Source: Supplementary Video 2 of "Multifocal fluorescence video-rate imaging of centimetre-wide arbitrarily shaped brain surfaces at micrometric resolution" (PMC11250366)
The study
The authors build MFIAS, a microscope for curved surfaces. A spinning disc of cover glasses of different thickness shifts the focus within each camera exposure, while a micromirror device lights, at each glass thickness, only the regions assigned to that depth by a depth map made beforehand. They test it on the dorsal cortex of living mice.

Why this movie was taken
It is part of the basic test of the system on blood vessels. An awake, head-fixed wild-type C57BL/6J mouse was injected with FITC-dextran (70,000 MW), which labels the vessels; it is shown in grey, bright where there is dye. Left panel: MFIAS ON. Right panel: MFIAS OFF, which we take to be conventional imaging. The movie opens on the global view with a red box in each panel and ends on a closer view. That the closer view is the boxed area is likely but not stated. A short white bar and a text label mark one vessel in the left close-up. Scale bars in the global view 1 mm; close-up scale, frame interval and duration are not given.

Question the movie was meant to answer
How do the vessels look across the cortex and in close-up in the two modes, and does anything about them change over time?

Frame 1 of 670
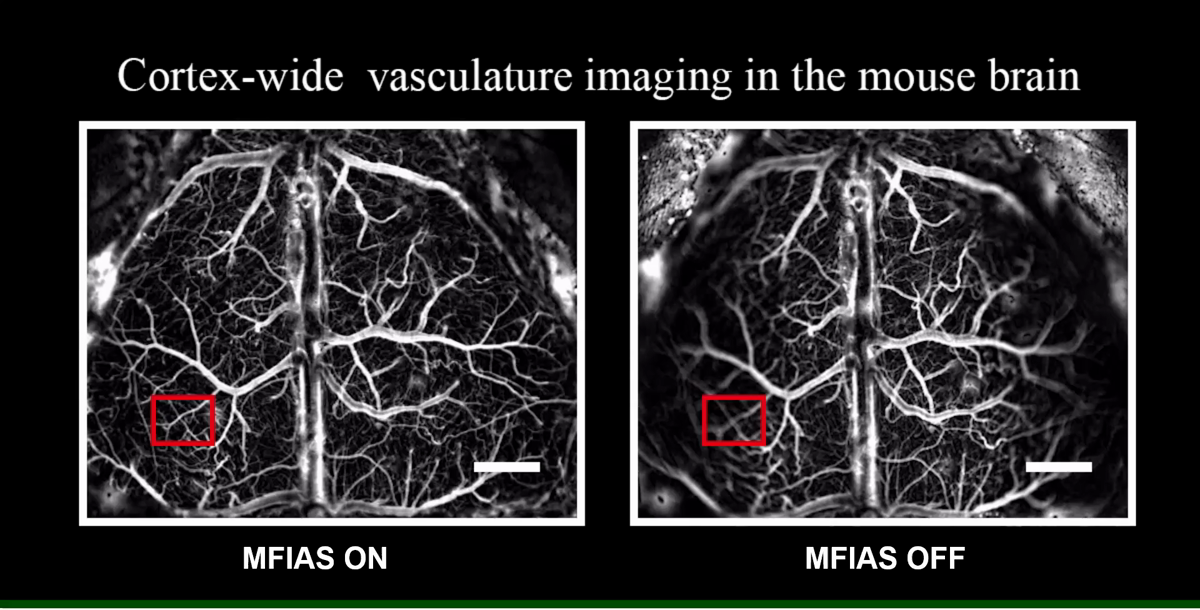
The brain's surface circulation is filled with dye-labelled plasma, from large trunks down to a fine mesh between them. In mouse cortex, pial arteries spread over the surface and send penetrating branches down to capillaries; blood returns through ascending venules to pial veins and the dural sinuses. Smooth muscle sets arterial diameter, so an awake animal's vessels can dilate and constrict with neural activity and arousal. The 70 kDa dextran normally stays inside the vessels because the endothelial tight junctions of the blood-brain barrier hold it back, so the signal reports the plasma-filled lumen; red cells exclude it.

The broad trunks that gather branches and widen toward the midline are probably veins draining into the superior sagittal sinus, which runs between the hemispheres. Thinner, long vessels entering from the lateral edge of the cortex may be middle cerebral artery branches, though shape alone cannot prove this. The parenchyma stays dark between vessels, with no obvious leakage.

Lateral vessels, including those in the boxed area, are crisp with MFIAS and faint without it; the cortex curves out of focus there, so this is not poor perfusion. One frame cannot show flow or diameter change; the close-up may test both.

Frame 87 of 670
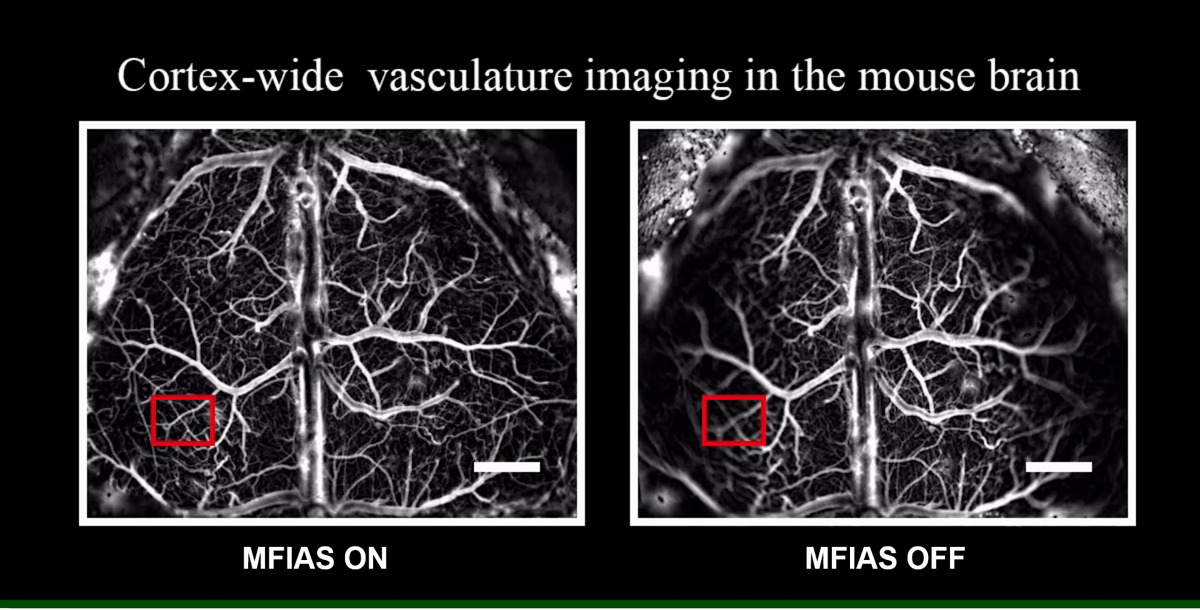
The cortical circulation keeps its pattern and calibre over this interval. The same trunks, branches and fine mesh stay filled in both hemispheres, with no vessel appearing, dropping out or measurably changing width. The large trunk opposite the boxed side dims slowly, by about 6%, and its ascending tributary by about 10%, without narrowing. Only the MFIAS view shows this, so it is probably an imaging drift rather than less blood. The dextran seems already mixed through the blood, since a first pass would light arteries before veins. The parenchyma between vessels does not brighten, so there is still no sign of leakage across the blood-brain barrier, though the elapsed time is unknown and a filtered background could hide a diffuse leak.

Steady brightness does not mean still blood or a fixed vessel wall. Evenly labelled plasma looks the same whether or not it moves, and the dark gaps left by red cells are too small to resolve here. By the scale bar, this view samples the cortex only about every 15 µm, whereas arterioles in awake mice typically dilate by only a few micrometres, so ordinary vasomotion could pass unseen.

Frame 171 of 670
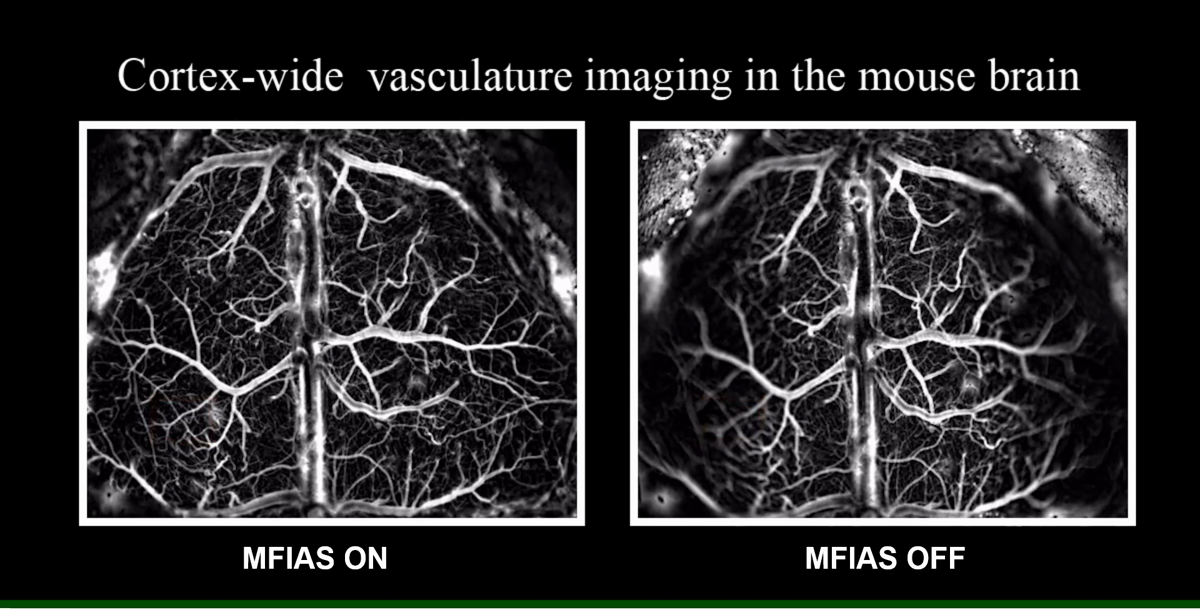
The cortical circulation again keeps its pattern and calibre. The same trunks, branches and mesh stay filled in both hemispheres, and the opposite trunk and its tributary regain the small brightness they had lost, so that dimming was temporary. The plasma is not measurably losing dye either, which fits its size: in other work, 70 kDa dextran is filtered only slowly by the kidney and circulates for a long time, so vessels should fade little over a short recording.

With the box outline now gone, the small branches of the lateral territory can be followed without interruption into their neighbours. A small hazy bright patch lies among them near the box's medial edge in the MFIAS view. The outline partly covered this spot before, so its exposure is not evidence of new leakage; it may be a dense knot of fine vessels or out-of-focus signal. Vessel-wall movement at this scale remains untested.

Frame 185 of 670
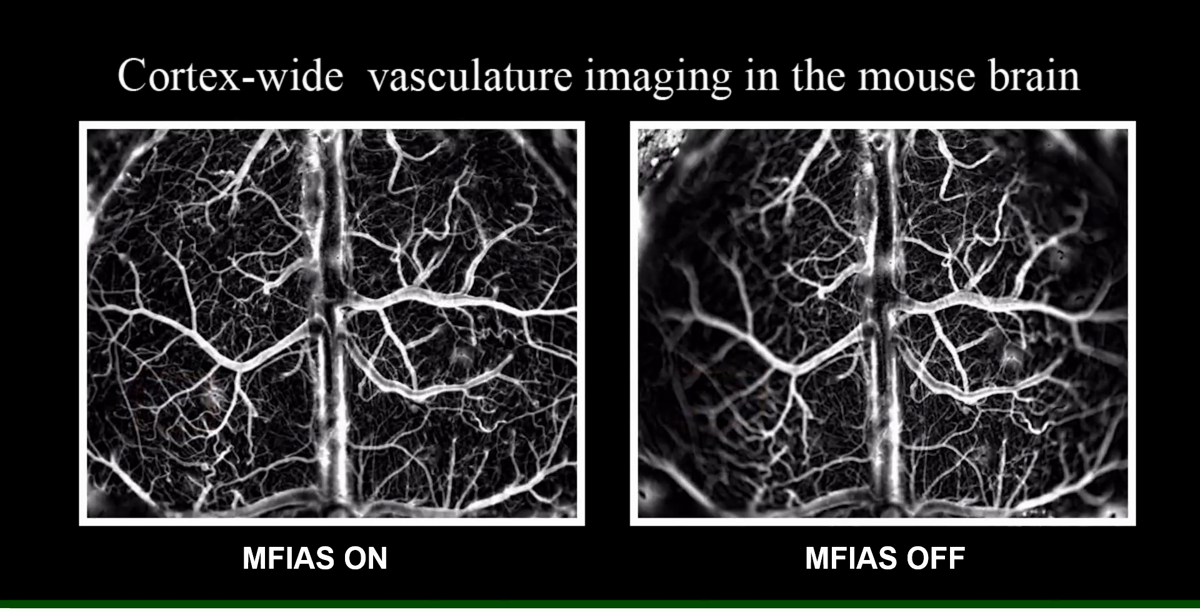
The circulation is now shown frozen at one instant. The slow flicker of the live view stops soon after the last note, and a single moment is enlarged toward the boxed territory: lumens, branch points and the spaces between them grow together by roughly a fifth in both hemispheres. The vessels look larger because of this zoom, not because they dilate, and the large trunks at the rostral end pass out of view without emptying. True dilation would widen the lumen without spreading branch points apart, and in the cortex it would mainly involve arteries and arterioles, whose smooth muscle relaxes, while veins change less.

The hazy patch in the lateral territory lies among the same branches as before, and a similar patch in the opposite hemisphere appears in both modes, so neither is created by MFIAS. Because no biological time passes in a held frame, it cannot test calibre change, blood flow or dextran leakage; only the anatomy becomes easier to read.

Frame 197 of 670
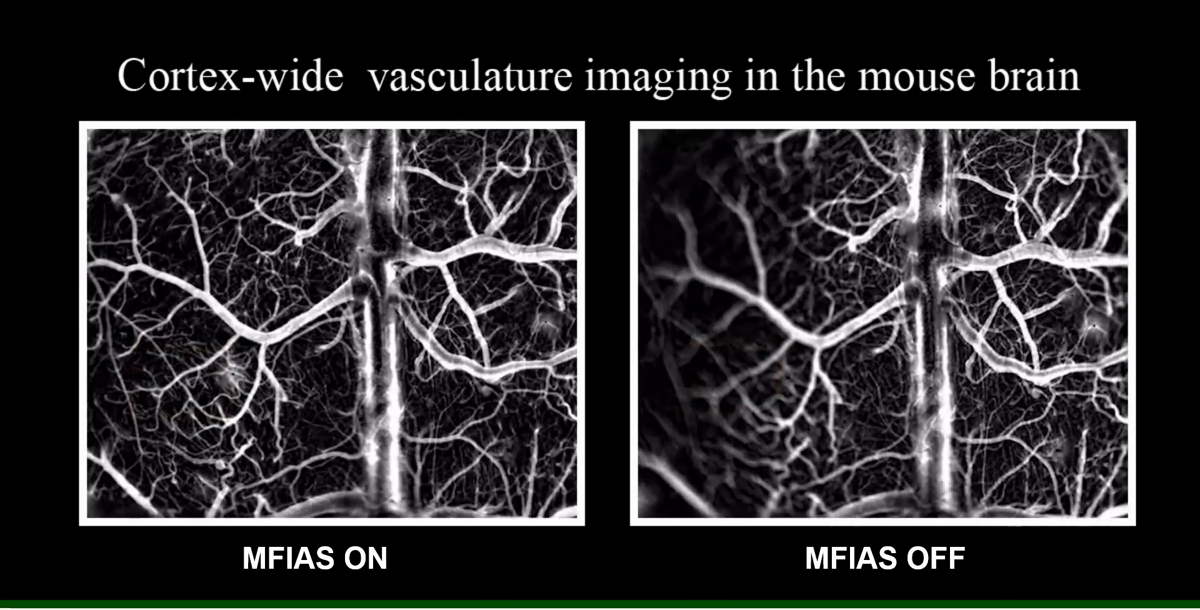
The drainage pattern becomes clearer as the same held instant is enlarged by roughly another quarter: a large trunk from each hemisphere reaches the midline sinus, supporting their identity as veins that collect blood from the cortex. The circulation cannot show a response here, because trunks, fine branches and branch spacing all grow together and no biological time passes. The unchanged extent of the hazy patches therefore says nothing about leakage.

The curved tributary opposite the boxed side has a darker stripe between brighter edges, and the sinus a dark core. Red cells gather toward the centre of flowing blood and leave a plasma-rich layer at the wall, which could contribute to this pattern. However, background subtraction or filtering can also hollow out wide vessels, so the stripe is not evidence of flow.

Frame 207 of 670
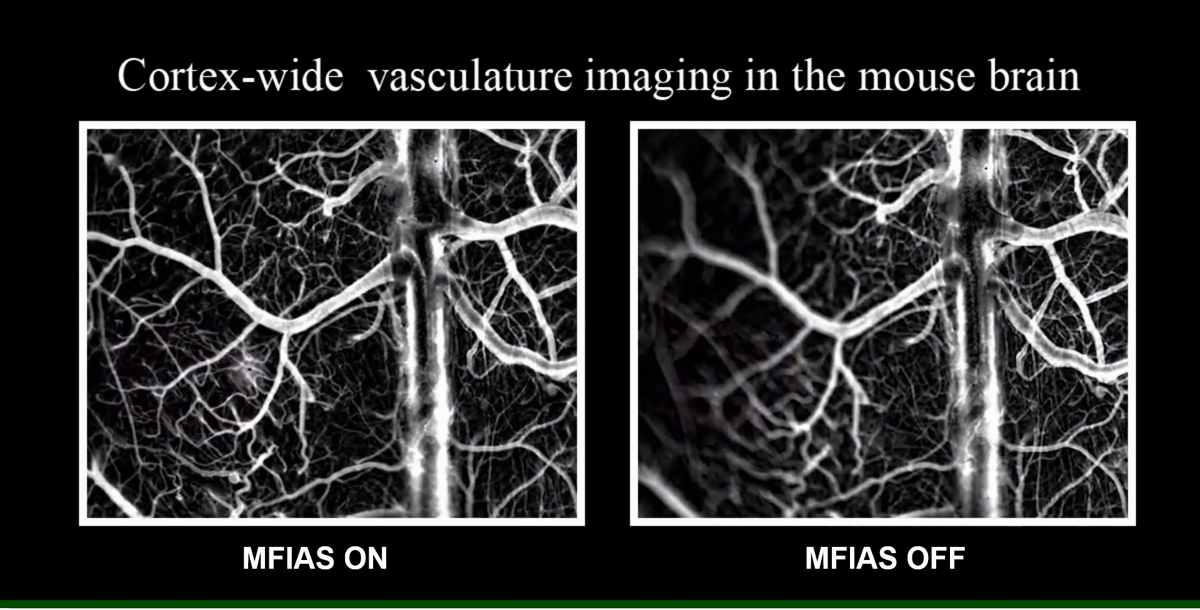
The venous trunk on the boxed side flares as it meets the midline sinus and ends in a round dark spot under a bright rim. This is probably where the vein turns to enter the sinus, though red-cell-rich blood or image filtering could also darken it.

In the opposite hemisphere, a thin vessel appears to cross the curved tributary and brightens where they overlap. Wide-field signal adds through depth, so this suggests two vessels at different levels rather than a junction. Arteries and veins often cross this way on the pial surface, but their identity here is unproven.

The circulation is still held at the same instant and only enlarged, by roughly a fifth. Lumen widths and branch spacing grow together, and the hazy patch opposite the boxed side simply leaves the field, so neither calibre nor leakage can be judged.

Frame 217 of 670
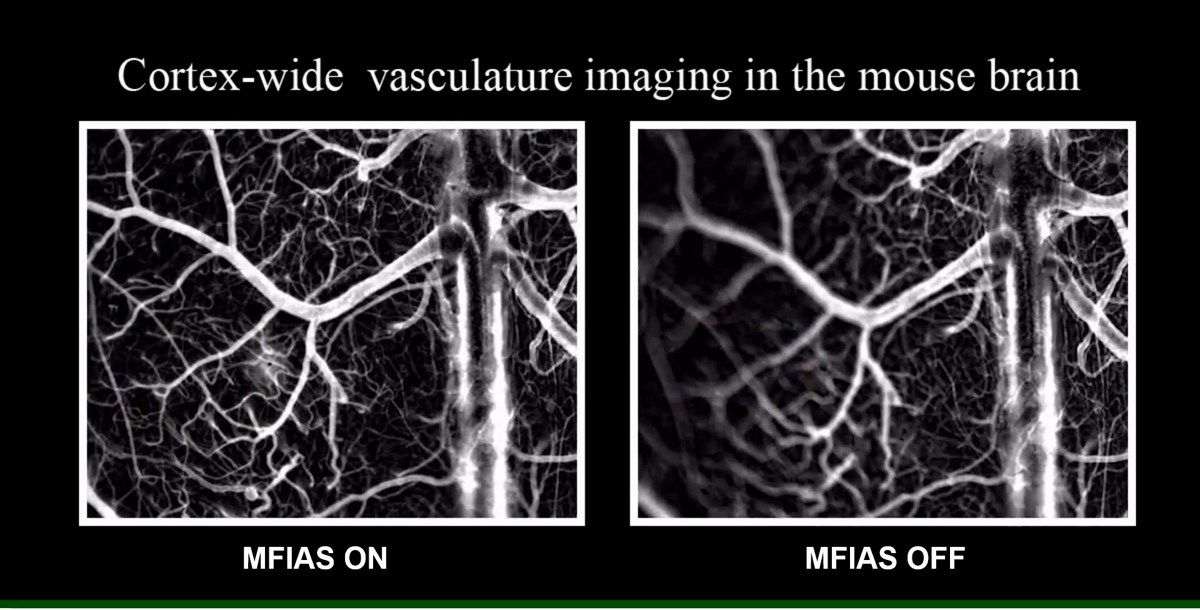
The venous trunk's bright rim now seems to bend over the dark spot and continue along the sinus toward its caudal end. This strengthens the idea that the vein turns there to join the sinus, which in mice drains caudally, but shape alone does not show flow. Just caudal to the trunk, a short curved vessel ends in a bright tip. It is probably an ascending or penetrating vessel turning into the cortex, where a lumen seen end-on stacks more labelled plasma along the line of sight.

The hazy patch in the boxed territory begins, with MFIAS, to separate into fine strands. That favours a knot of small vessels over pooled dextran, though some haze remains.

The circulation is still the same held instant, enlarged by roughly a fifth, so the cropped opposite tributary has not emptied, and neither dilation nor leakage could show.

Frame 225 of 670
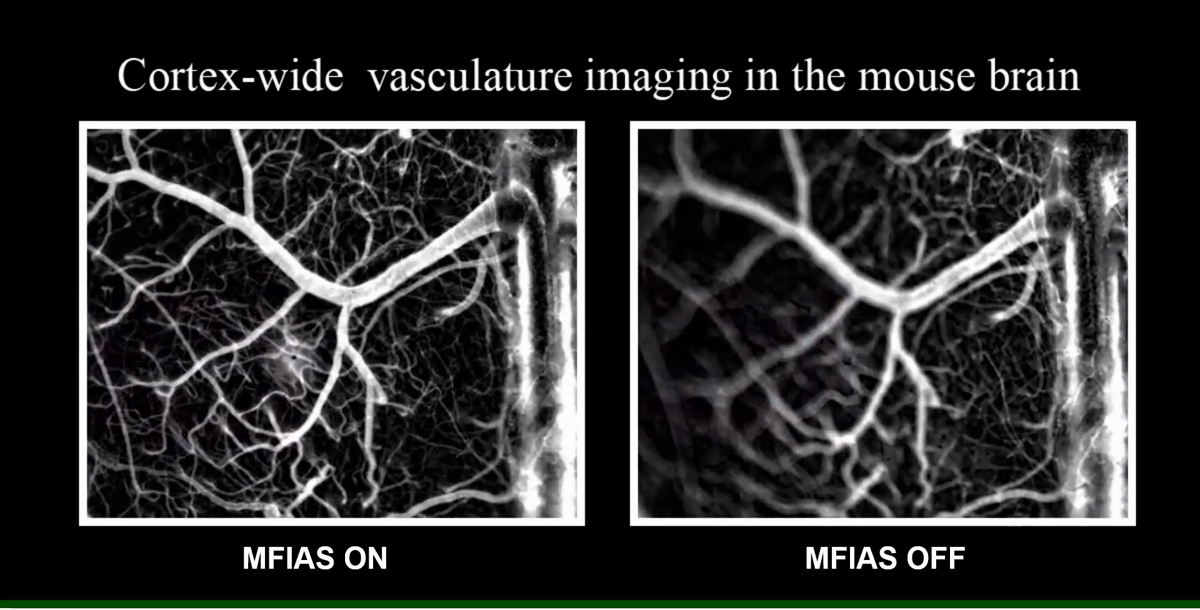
The hazy patch in the boxed territory resolves further with MFIAS into fine strands around a small dark centre, which again favours small vessels. Their layer is unknown, though; dural vessels are fenestrated, unlike those of the brain (PMC8281977), so some haze there would not mean leaky cortex.

A side branch below the main trunk runs to a blunt bright tip with thin strands beyond, and a vessel of similar width meets it just short of the tip and runs on away from the trunk. Like the curved vessel near the midline, whose tip also fades into faint strands, the tip probably turns into the cortex. Since the trunk is probably a vein, it would be an ascending venule bringing capillary blood up to the surface, but flow direction is not visible.

The circulation is still the same held instant, enlarged by roughly a fifth, with the opposite hemisphere cropped out; calibre and leakage remain untestable.

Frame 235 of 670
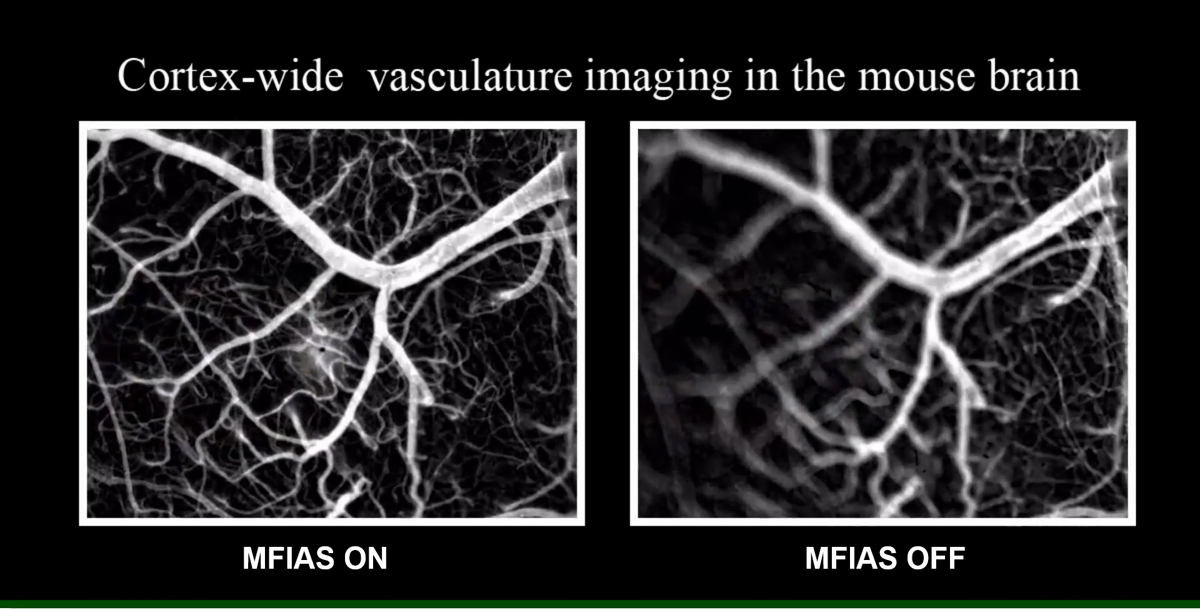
The medial vessels separate better at this scale. A thinner, dimmer vessel runs beside the venous trunk toward the midline without visibly joining it and overlaps the short curved vessel. It may be a smaller vein with its own route to the sinus, or an artery. Faint lines also cross the trunk's flared medial end in both modes, perhaps small meningeal vessels passing over it. The hazy patch shows its dark centre and strands more plainly.

The circulation is still the same held instant, enlarged by nearly a fifth. Lumens and branch spacing grow together, and the midline sinus leaves the field without emptying, so neither dilation nor leakage could show.

Successive enlargements now space the displayed samples by roughly 5 µm of cortex. Arteriolar dilation of a few micrometres would still be hard to see, and the finest strands cannot be sized as capillaries.

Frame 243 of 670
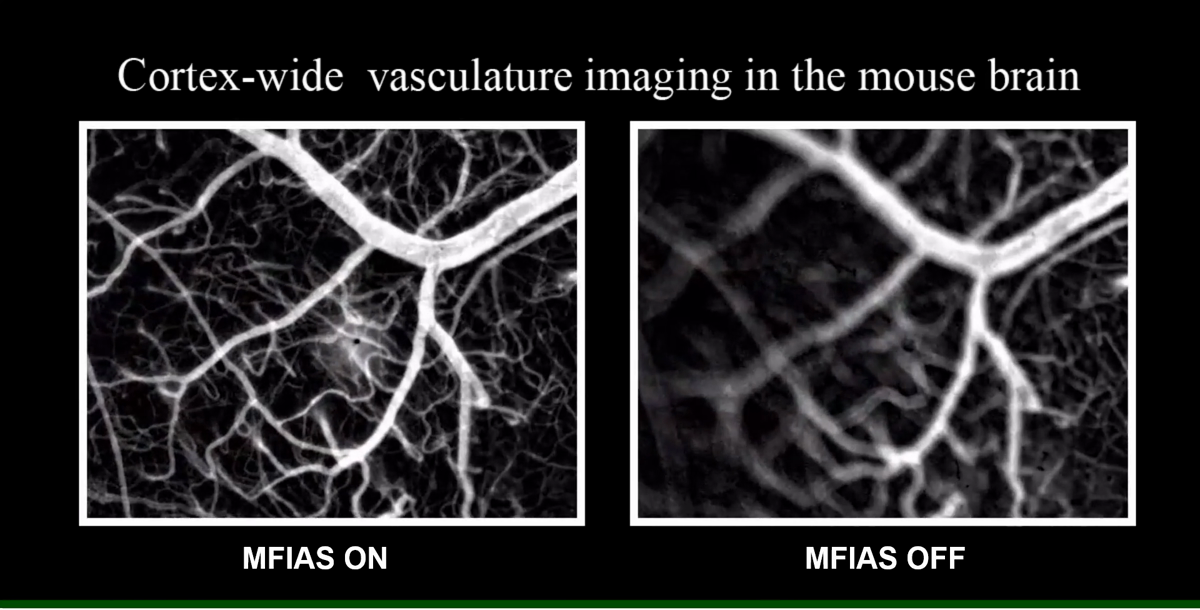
A long, thin vessel can now be traced from the lateral edge to a lateral tributary of the venous trunk. It appears to continue beyond that tributary and curve to the bright end of the trunk's lower branch. If both contacts are true junctions, it links two venous tributaries; in other work, such anastomoses give blood alternative drainage routes. If it only overlaps them, it could be an arteriole crossing the veins. Without visible flow direction, these frames cannot decide.

The hazy patch's dark centre is sharply round and blacker than the tissue around it. A fainter, blurred spot lies at the matching place without MFIAS, so it is probably something real that blocks light rather than a mark made by MFIAS processing alone.

The circulation is still the same held instant, enlarged by roughly a fifth, so the medial vessels are cropped rather than emptied, and neither dilation nor leakage could show.

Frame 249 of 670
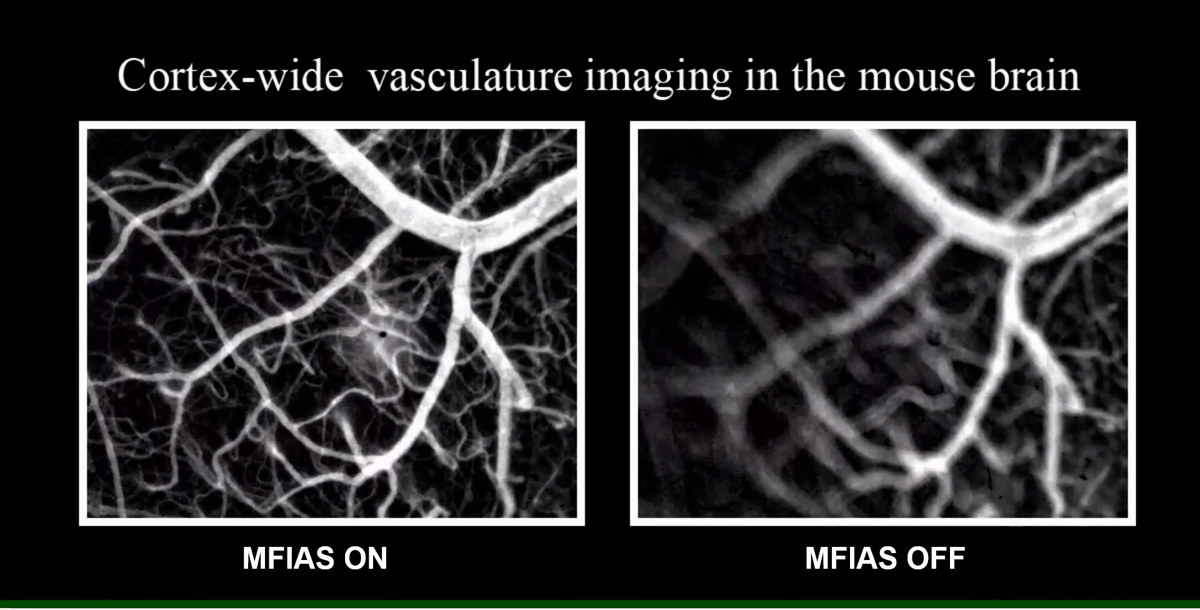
The venous trunk's side branch probably drains two sources. A surface venule of similar width meets it just short of the bright tip, and at the tip itself a venule probably rises from the cortex. This holds only if the first contact is a true junction; a vessel passing underneath would look much the same.

The long, thin lateral vessel holds nearly the same course and width across the lateral tributary and another vessel farther out. That slightly favours crossing over joining, and hence an arteriole, but its medial contact with the lower branch remains unexplained.

The circulation is still the same held instant, enlarged by roughly an eighth, with the hazy patch and its strands growing only in step. No time passes, so dilation and leakage cannot be assessed.

